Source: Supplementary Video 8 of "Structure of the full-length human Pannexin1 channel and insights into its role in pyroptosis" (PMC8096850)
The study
The authors model the structure of human PANX1, a large-pore membrane channel, by cryo-EM and simulation. They also test what the channel does in human macrophages given immune stimuli, using knockdown and overexpression. The macrophages are made from the THP-1 monocytic cell line with PMA.

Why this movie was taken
It is one of three movies (S7-9) of macrophages carrying a second PANX1 shRNA (shRNA-2), filmed after they engulfed E. coli bioparticles. Companion movies show scrambled-shRNA controls (S1-3) and another PANX1 shRNA (S4-6). Grey is the transmitted-light (phase-contrast) image; red should be the pHrodo red E. coli bioparticles, a dye that brightens in acidic compartments. Single panel, IncuCyte S3, 10x objective. The caption says imaging began 10 h after phagocytosis, one image per hour for 3 days; the printed clock runs from 0d 0h 0m to 2d 23h 30m. No scale bar is visible.

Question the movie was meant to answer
What happens to the shape, contents and survival of PANX1-knockdown macrophages over three days after they take up bioparticles?

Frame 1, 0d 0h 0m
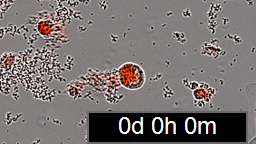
These are PMA-differentiated THP-1 macrophages with PANX1 knocked down, already some 10 h past feeding on E. coli bioparticles. A macrophage wraps bacteria in actin-driven membrane, seals them into phagosomes, then acidifies these with the V-ATPase and fuses them with lysosomes for digestion. pHrodo brightens as pH falls, so it reports cargo in acidic compartments; particles left in the near-neutral medium stay dim. PANX1 forms a large-pore channel, known from other work to release ATP and other small molecules and, once caspases cleave its tail, to open during apoptosis. The experiment asks whether losing it changes how loaded macrophages hold their shape, handle cargo and survive.

Uptake and acidification have clearly happened: the largest macrophage is packed with bright pHrodo cargo, mostly toward one side, and smaller cells nearby also hold bright cores. That large cell is round with a smooth, unbroken margin, so its membrane looks intact, but rounding could mean heavy loading, weak adhesion or early swelling. A weakly fluorescent trail beside it may be clumped particles on its surface or a thin, cargo-filled part of a cell. Many dim particles remain outside, so further uptake is possible. A single frame cannot show which cells are healthy.

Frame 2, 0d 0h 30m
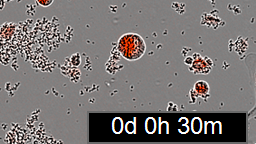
The loaded macrophages and the cells around them are rearranging within half an hour, so at least some still have a working cytoskeleton. The whole field shifted together, so the common displacement is not migration. The faintly pHrodo-positive trail beside the largest macrophage has gone, while a compact patch with similar weak signal now lies against the small neighbour at the trail's far end; the dim clump below stayed put. The trail was therefore more likely a separate, thin macrophage studded with particles, which contracted or crawled toward the neighbour, than an arm of the large cell, though loose particles that drifted cannot be excluded. The largest macrophage keeps its diameter, so there is no sign of swelling.

The macrophage farther up on the left has lost its broad, fluorescent skirt, and the part still in view is smooth and round. Retraction or detachment could explain this; rounding alone does not mean death. Conversely, the right-hand cell's compact core now looks looser, as if respreading. The largest cell stays bright and sharply bounded, so its cargo remains acidic and no rupture is evident.

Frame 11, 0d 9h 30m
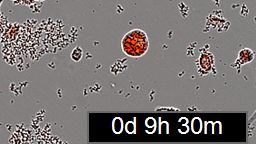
The macrophages are following different courses: some roam and gather particles, while the most heavily loaded one stays round and holds its cargo. In that cell, bright pHrodo cargo spreads from about 70% to nearly 90% of the body by 6h30, and its total signal rises by roughly a quarter. More phagosomes have probably acidified; mixing or rotation of a round cell would explain the spread but less easily the rise. Its diameter barely changes and its margin remains sharp, so progressive swelling now looks unlikely.

The weakly pHrodo-positive patch behaves like a crawling macrophage. It joins a strip of the particle carpet at 1h30; by 2h30 the strip is gone and a larger, particle-studded mass lies against the clump touching the largest cell. By 3h30 the mass is out of sight and the clump has lost its near part. The roaming cell probably swept up both, though the largest macrophage may have engulfed some.

The loaded macrophage below the particle-ringed one migrates nearly two large-cell diameters to the far right, mainly between 1.5 and 5.5 h, with particles clinging to it. An unlabelled, elongated cell by the lower edge extends and reorients a thin process at 6.5–7.5 h. Such actin-driven movement needs metabolic energy, so PANX1 knockdown and cargo have not immobilised these cells.

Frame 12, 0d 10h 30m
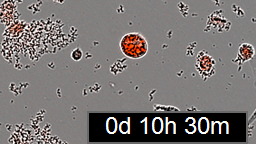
Crawling and reshaping continue, so the macrophages still have working adhesions and actomyosin ten hours into filming. A pHrodo-positive macrophage now lies at the upper-left margin of the particle carpet. It probably crawled from the top edge, where the fluorescent material has largely gone and a dim clump remains. At the far right, the loaded cell has shifted away from its particle tail but stays attached to it. Its neighbour has redistributed its adherent particles toward its lower end, and the unlabelled cell by the lower edge comes further into view.

The small unlabelled cell beside the carpet has contracted from an oval to a compact sphere. It may have lost adhesion or begun dying, but it shows no blebs or fragments. The largest macrophage slides about a tenth of its diameter and becomes slightly oval, with bright cargo and an intact margin, so it is neither swelling nor leaking. Two lone particles below it vanish without a visible cell reaching them, which favours drift over uptake.

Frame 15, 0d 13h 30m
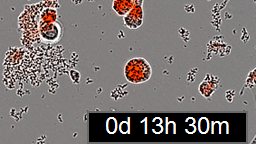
The macrophages keep crawling and respreading, and the cell suspected of dying has recovered. The small unlabelled cell extends a process to the particle carpet by 11h30 and stays polarised against it, so its earlier rounding was probably transient loss of adhesion. The elongated unlabelled cell swings and lengthens its process until 12h30; then a jump of the whole field hides it.

By 12h30, the particle-laden macrophage has left the carpet's upper-left margin, probably having crawled to the fluorescent mass farther right. At 13h30 the shifted view shows that mass with a small bright macrophage and a round, partly pHrodo-positive cell. A similar trio stood higher up at 8h30, so the group has probably moved together, about one large-cell diameter toward the carpet. The round cell's bright phase halo suggests a tall, weakly attached cell, though not necessarily a dying one. Two pHrodo-bright macrophages now touch above the largest cell, on ground that was bare at 8h30, so they must have arrived since.

The lower right-hand macrophage shifts its adherent particles to one side while barely moving its body, probably through cortical actin flow or pivoting. The largest cell keeps its diameter and sharp margin, but a cargo-poor rim opens on one side, suggesting cargo repositioning or slight spreading rather than leakage.

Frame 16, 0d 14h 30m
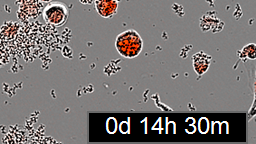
The loaded macrophages keep moving, so heavy cargo still does not prevent adhesion and traction. The whole field jumped again. Relative to fixed clumps, a bright macrophage, probably one of the touching pair above the largest cell, has travelled about one large-cell diameter. It now lies over the spot where a small particle cluster sat, having either covered or engulfed it.

The round, haloed cell has moved about half a diameter along the carpet's edge. Its pHrodo signal, previously on one side, now fills its centre, suggesting rotation, cargo redistribution or less overlap with its neighbour. It remains tall and intact, without blebs.

The lower right-hand macrophage tapers to a point opposite its adherent particles, fitting renewed polarisation, while the far-right cell pulls into a compact sphere beside its tail. The elongated unlabelled cell is visible again and still extended. In the largest macrophage, the cargo-poor rim has shifted around the edge at unchanged diameter, favouring internal repositioning or rotation over spreading.

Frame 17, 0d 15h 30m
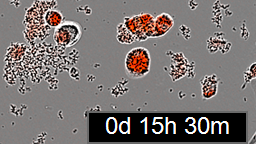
The macrophages are crawling fast, and two loaded cells again sit together. After allowing for another whole-field jump, the bright macrophage above the largest cell has moved one to two large-cell diameters and lies against a second pHrodo-bright cell, with particles clinging to their rear. The second cell is probably its partner from 13h30, hidden above the view an hour ago. The constriction between them suggests contact, not fusion.

A flattened, weakly pHrodo-positive macrophage studded with particles has arrived beside a small clump where the substrate was bare. Its route was not captured; its dim signal suggests that most of its particles are outside it or not yet acidified.

The largest cell opens a thin, cargo-free skirt along its lower edge while its body shifts slightly the other way. This looks like a lamella or trailing edge on the substrate, so at least part of it now appears to be spreading, contrary to my earlier preference for internal repositioning alone. Its cargo stays bright.

The haloed cell's pHrodo is one-sided again, supporting rotation or cargo movement. No cell shows lysis.

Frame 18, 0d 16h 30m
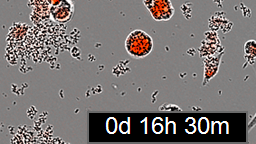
The loaded macrophages are still generating traction and changing partners. After allowing for another whole-field jump, the flattened, particle-studded macrophage has crawled about one large-cell diameter and now touches the lower right-hand macrophage, leaving part of the small clump beside it behind. Its pHrodo stays weak, so moving has not brought obvious new acidification. The cell it reached has barely shifted but has spread, pulling out a sharp tip and a thin, cargo-free edge; contact may have prompted this, but it was already polarising.

In the touching pair, the particle-bearing partner has moved largely out of view or over the other cell. Its clinging particles left with it, confirming that they were attached to the cell.

The largest macrophage has mostly lost its skirt and become rounder: its long axis shortens as its short axis widens, leaving its mean diameter unchanged. It probably drew the lamella back into its body, so that spreading was brief. Its cargo remains bright and its margin sharp, with no sign of swelling or rupture.

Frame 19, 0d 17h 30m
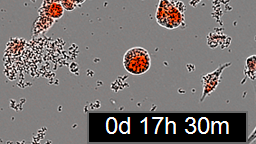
The macrophages are breaking contacts and gathering particles, and one has changed shape sharply within the hour. After allowing for another whole-field jump, the lower right-hand macrophage stays nearly in place but becomes a spindle, with long, thin processes at both ends. That fits stretching between adhesions as its neighbour departed. The particle-studded macrophage that touched it is gone, leaving bare substrate; it probably crawled out of view, though its route was missed and partial overlap or fusion cannot be excluded.

The bright macrophage above the largest cell has advanced roughly half a large-cell diameter toward a loose clump. That clump is no longer in place, while dim particles now cling to the near side of the cell, so it has probably captured them without yet acidifying them.

The haloed cell has left the carpet's edge, moving or changing shape among a crowded line of macrophages. The largest cell keeps its diameter and margin, but its pHrodo cargo is again one-sided, supporting internal repositioning or rotation.

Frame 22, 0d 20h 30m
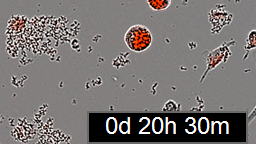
The macrophages are dispersing and reshaping while still gripping their particles, so adhesion and actomyosin tension persist past 20 h. The lower right-hand macrophage stays in place but draws out a longer, thinner process by 18h30 and holds both ends anchored. Its central body broadens, and particles gather along one flank without brightening in pHrodo, so they are probably still outside it.

After allowing for another whole-field jump, the bright macrophage above the largest cell moves about half a large-cell diameter sideways toward it. Its visible part rounds up with a smooth edge. The weakly pHrodo-positive cell tapering onto the carpet leaves within an hour; a similar cell appears farther along at 18h30, then exits.

A particle clump appears beside the spindle at 18h30 and is gone an hour later. A similar one then adheres to the faintly pHrodo-positive cluster above, by drifting or being carried by a cell. The largest macrophage roughens briefly at its upper margin, then smooths at unchanged diameter, with bright cargo and no rupture.

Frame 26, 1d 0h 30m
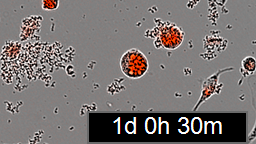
The PANX1-knockdown macrophages still pull on the substrate at 24 h, but each moves in its own way. Relative to fixed clumps, the bright macrophage above the largest cell crawls about three-quarters of a large-cell diameter past it by 22h30, then nearly stops. Its pHrodo stays bright while dim particles cling mainly behind it, consistent with rearward cortical flow sweeping surface-bound particles back rather than engulfing them. In the final hour, a weakly fluorescent, particle-studded macrophage reaches bare substrate beside the carpet; it probably crawled in, covering at least one large-cell diameter.

The spindle keeps its position and lengthens slightly. Its particles collect on the lower flank and its upper process clears, suggesting traffic along the cell under sustained tension.

The largest cell stays put at constant diameter. Its cargo-poor crescent now remains on one side for four hours, so continuous rotation looks unlikely; stable cargo polarity fits better. No cell visibly blebs or ruptures.

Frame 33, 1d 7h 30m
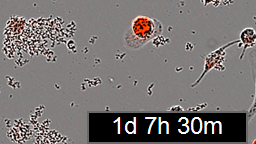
The largest macrophage changes state: after staying round until at least 4h30, it shows a thin, pale margin by 5h30, which extends on opposite sides by 6h30. Its bright pHrodo cargo draws into a smaller, compact core. By 7h30 the core has moved about a third of the original cell diameter relative to fixed clumps, leaving a broad margin behind. Shifting lamellae and centripetal cargo transport would explain this as renewed spreading and crawling; the pale veil could also be early membrane damage or ballooning. The core's persistent signal shows that acidic compartments remain, but cannot prove the plasma membrane is intact. The nearby clump shrinks in the final hour as another appears against the cell, perhaps captured by it.

The bright, particle-bearing macrophage had only paused. It touches the weakly fluorescent cluster at 3h30 and bends it, and by 6h30 that cluster, fixed since the start, has gone from the substrate except for a compact, faintly pHrodo-positive knot held against the macrophage. The cell has therefore swept most of it up or torn it loose before largely leaving view. The anchored spindle lengthens its upper process, which reaches the far-right round cell, still under tension.

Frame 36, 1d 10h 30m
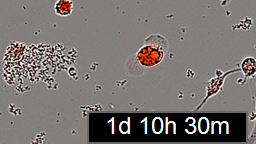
The largest macrophage keeps changing shape around a bright, tightly packed cargo core. By 8h30 its right-hand margin bulges into a rounded lobe, which swings to the upper side by 10h30, while the core drifts about a quarter of the original cell diameter over three hours. The lower-left veil hardly moves relative to fixed clumps, which fits a thin, adherent sheet with the thick body shifting over it. The repeated reshaping favours active lamellae, but two smooth, pale lobes could still be membrane ballooning. The core broadens into an oval, and large, evenly bright pHrodo areas appear from 9h30, probably fused phagolysosomes or cargo turning into view. Its acidity persists.

The clump against this cell is gone by 8h30. A similar one appears farther up and to the right and recedes further by 9h30, so transport by drift or another cell looks likelier than the capture I suggested.

The spindle stays anchored while particles shift from its flank to the base of its upper process, suggesting continued surface traffic. The bright round macrophage near the top, seen earlier from 1d 2h30 to 6h30, is back in view and has barely moved.

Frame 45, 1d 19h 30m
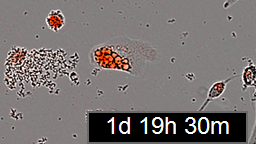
The largest macrophage is now clearly a crawling cell. Relative to fixed clumps, it arcs away and then toward the particle carpet, a net 1.5 original diameters in nine hours. A narrow clear rim leads, the packed cargo follows, and a wide, thin sheet trails, with a smooth, taut flank fitting actomyosin contraction between adhesions. Small, faint pHrodo spots within the sheet suggest cytoplasm with minor acidic vesicles, so membrane ballooning, which I had kept open, now looks unlikely.

From about 15h30, its compact core resolves into many rounded, pHrodo-filled compartments, some large. Phagolysosome fusion or vacuole swelling could produce these, although flattening may also simply separate them in view. They remain acidic and contained.

The spindle stays anchored but sheds its surface particles. At 11h30 they bunch along its upper process toward the far-right cell, and by 12h30 a similar cluster lies against that cell, so they were probably handed over along the process, though the transfer itself falls between frames. By 13h30 the spindle is largely bare. The upper round macrophage moves about half a large-cell diameter toward the carpet and acquires a rough, probably particle-coated edge.

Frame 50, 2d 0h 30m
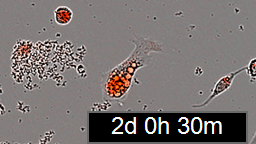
The largest macrophage stretches as its body crawls forward while its rear stays stuck. Relative to fixed clumps, the cargo-filled body moves about one original cell diameter in five hours, roughly three-quarters of its now stretched length, along the carpet's side, progressing at every hourly step and pivoting toward a clump ahead. The faint pHrodo patch in the trailing sheet hardly moves. By 23h30 the sheet narrows into a neck with spiky margins, probably retraction fibres left as actomyosin pulls against old adhesions. Larger rounded compartments line up toward the neck, still pHrodo-positive, so they remain acidic and contained.

Clumps lying in its path at 19h30 are missing from the substrate once it has passed, so it probably engulfed them or carries them on its surface. Another, touched at 23h30, is partly lost an hour later.

The spindle stays anchored and its body slims under tension. The upper round macrophage stays put but alternates between rough and smooth edges, so the particle coating I inferred may be transient, or its appearance may depend on focus.

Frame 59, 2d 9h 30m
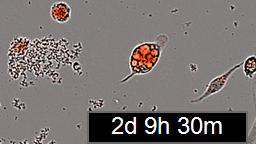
The largest macrophage reverses polarity, then contracts. Until 1h30 its body still faces the clump. Between 1h30 and 5h30 the cargo shifts back toward the anchored sheet, by about its own width relative to fixed clumps. Its former front collapses into a thin tail, and the clump is left behind, so actomyosin probably pulled the body toward the stronger adhesions. A brief veil on the other flank is gone by 7h30, leaving a taut, nearly oval body.

A smooth, pale lobe then replaces the retracting sheet and is still there at 9h30. Ordinary blebs retract within minutes, so this is either a withdrawn lamella or ballooning membrane, the first credible warning of damage. The cargo's unchanged pHrodo argues against lysis: dying control macrophages carrying scrambled shRNA lose it.

The cargo now sits in fewer, larger compartments, the widest nearly 0.3 of the original cell diameter, best explained by phagolysosome fusion, perhaps with osmotic swelling. They stay pHrodo-bright, so they remain acidic and contained. The anchored spindle slims further as its pHrodo signal fades slightly, and the upper round macrophage stays put.

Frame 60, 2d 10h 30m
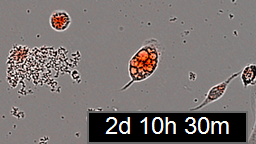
The largest macrophage is extending again on the side where the pale lobe sat, so its cytoskeleton is probably still working. Within the hour, the smooth, round lobe gives way to a thin, wrinkled veil over that end and partly down the flank. Relative to fixed clumps, the cargo-filled body lengthens toward this veil while the opposite tail stays in place. Actin-driven ruffling with the body pulled forward against an anchored tail would produce this. The damage warning I drew from the lobe is therefore weaker, although a collapsed membrane balloon could also look crumpled.

The phagolysosomes stay packed behind a sharp margin and pHrodo-bright, so they remain acidic and show no sign of release. Several look rounder and more distinct, fitting continued fusion or swelling, or simply a change in focus or packing.

The spindle keeps both ends anchored, but its body shortens into a plumper oval, reversing the recent slimming; tension has probably redistributed along it. The upper round macrophage stays put and intact.

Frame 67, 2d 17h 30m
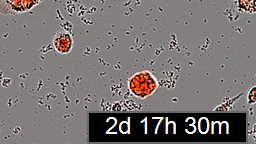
A disturbance between 11h30 and 12h30 scatters the carpet of particles across the field, while the main macrophages keep their relative positions. The same scattering strikes the companion movies in the same hour, scrambled controls included, so it was probably fluid flow or plate handling and not something these cells did. Their adhesions therefore still hold, whereas most of the carpet was loosely settled. The faint pHrodo-positive cell at the carpet's edge also disappears, perhaps dislodged.

Within the same hour, the largest macrophage loses its veil and rounds up; its tail is gone by 15h30. Contraction after losing peripheral adhesions fits better than swelling, since the body shortens. Large round compartments look distinct at 14h30 and 16h30 but small and crowded at 15h30 and 17h30; such alternation fits changing focus or thickness better than fission and refusion. pHrodo stays bright within a sharp margin, without visible release. By 17h30 the margin is angular toward a particle clump, hinting at renewed attachment.

Scattered particles gather into clumps near this cell, by settling or cell traction. Some cling to the anchored spindle's upper process, and others to the upper round macrophage. That cell carries a small rounded lobe from 14h30 to 16h30, either a protrusion or a captured small body like the one beside it at 13h30, and is round again by 17h30. Much of this cargo remains dim, so it is probably not yet acidified.

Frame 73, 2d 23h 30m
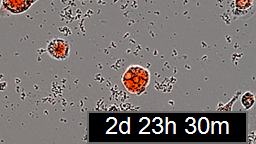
The PANX1-knockdown macrophages end the film intact and still handling particles, but the largest no longer crawls far. Its angular margin draws back from the clump within an hour, so the renewed attachment I suggested did not last. It stays round at constant diameter and shifts only about a third of that relative to nearby clumps, mainly after 20h30. A few dim particles hold to its lower edge from 18h30, apparently bound but not acidified. By the end, its cargo again shows distinct round, pHrodo-bright compartments, fitting mature, fused phagolysosomes.

Other cells remain active. A weakly fluorescent, particle-studded macrophage crosses the lower-left area between 19h30 and 21h30, leaving it nearly bare, so it probably gathered those particles. The smaller round macrophage pulls away from the clump above, with a particle-rich rim around a tighter acidic core. The upper-right cell shows a thin lamella.

No visible cell lyses over three days; whether PANX1 loss explains this requires the scrambled controls.

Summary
Macrophages wrap bacteria in actin-driven membrane, then acidify the phagosomes with the V-ATPase and fuse them with lysosomes; pHrodo reports the acidified cargo. Here the PANX1-knockdown macrophages were already loaded at the start. By 6h30, pHrodo cargo filled nearly all of the largest cell, which stayed round at near-constant diameter for over a day while neighbours crawled, swept particles off the substrate and changed partners. One neighbour became an anchored spindle from 17h30.

Between 1d 4h30 and 1d 6h30 the largest cell spread, then crawled with a trailing sheet. By 2d 0h30 its cargo lay in rounded, pHrodo-bright compartments, probably fused phagolysosomes. It reversed direction after 2d 1h30, pulled back toward its anchored sheet, and showed a wrinkled veil at 2d 10h30. It rounded up when a plate-wide disturbance, also seen in the companion movies, scattered the particle carpet between 2d 11h30 and 12h30, and stayed round to the end. Its cargo remained acidic throughout, and no visible cell lysed.

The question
Knockdown macrophages can survive three days with large acidic loads: the largest cell has a smooth margin and bright cargo at 0d 0h and 2d 23h30, and crawls in between (2d 0h30). Its shape cycles between round, spread and round; its contents change from densely packed cargo to large rounded compartments, clearest while it is spread.

The companion movies give the contrast. In all three scrambled controls (S1–S3), the largest loaded macrophage loses most of its pHrodo within about 16 h and then becomes a nearly immobile remnant; the bright area of the field falls to 8–20% of its start by 17h30. In S4, S8 and S9, with either PANX1 shRNA, bright area ends at about 80–125% of its start and loaded cells keep rounded, acidic vacuoles. The authors' captions likewise say that controls die and knockdown cells persist with growing vacuoles. This supports a protective effect of knockdown. These are few, chosen fields without a death dye, however, and the movies show neither knockdown level nor rescue.

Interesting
1. The largest macrophage began crawling only after more than a day. Digestion may have relieved a load that limited spreading, or adhesion may have recovered. The switch is clear, its cause uncertain; the largest cell in S4 was already spread at the start, so the delay is not a general effect of knockdown. Varying particle dose and imaging F-actin while tracking many cells would test this.

2. Its cargo came to occupy large round compartments. Fusion is plausible, because in companion S9 four large compartments became two between 0d 20h30 and 1d 0h30. Osmotic swelling or poor fission could add to it; in other work, blocking the lipid kinase PIKfyve enlarges lysosomes while reducing their number (PMC8610251). Flattening also improves visibility. Confidence in large compartments is high, in fusion here moderate. LAMP1 imaging in three dimensions, with PIKfyve activity measured or perturbed, could separate these.

3. Scrambled macrophages lost pHrodo as they died, whereas knockdown cells kept it. PANX1 may help carry overloaded macrophages toward death: caspases cleave and open it in apoptotic cells, and this speeds their loss of ATP (PMC7556867). Whether it acts before death or only shapes dying is speculative. A death dye with caspase and ATP reporters, plus rescue by normal or caspase-resistant PANX1, would test the order.

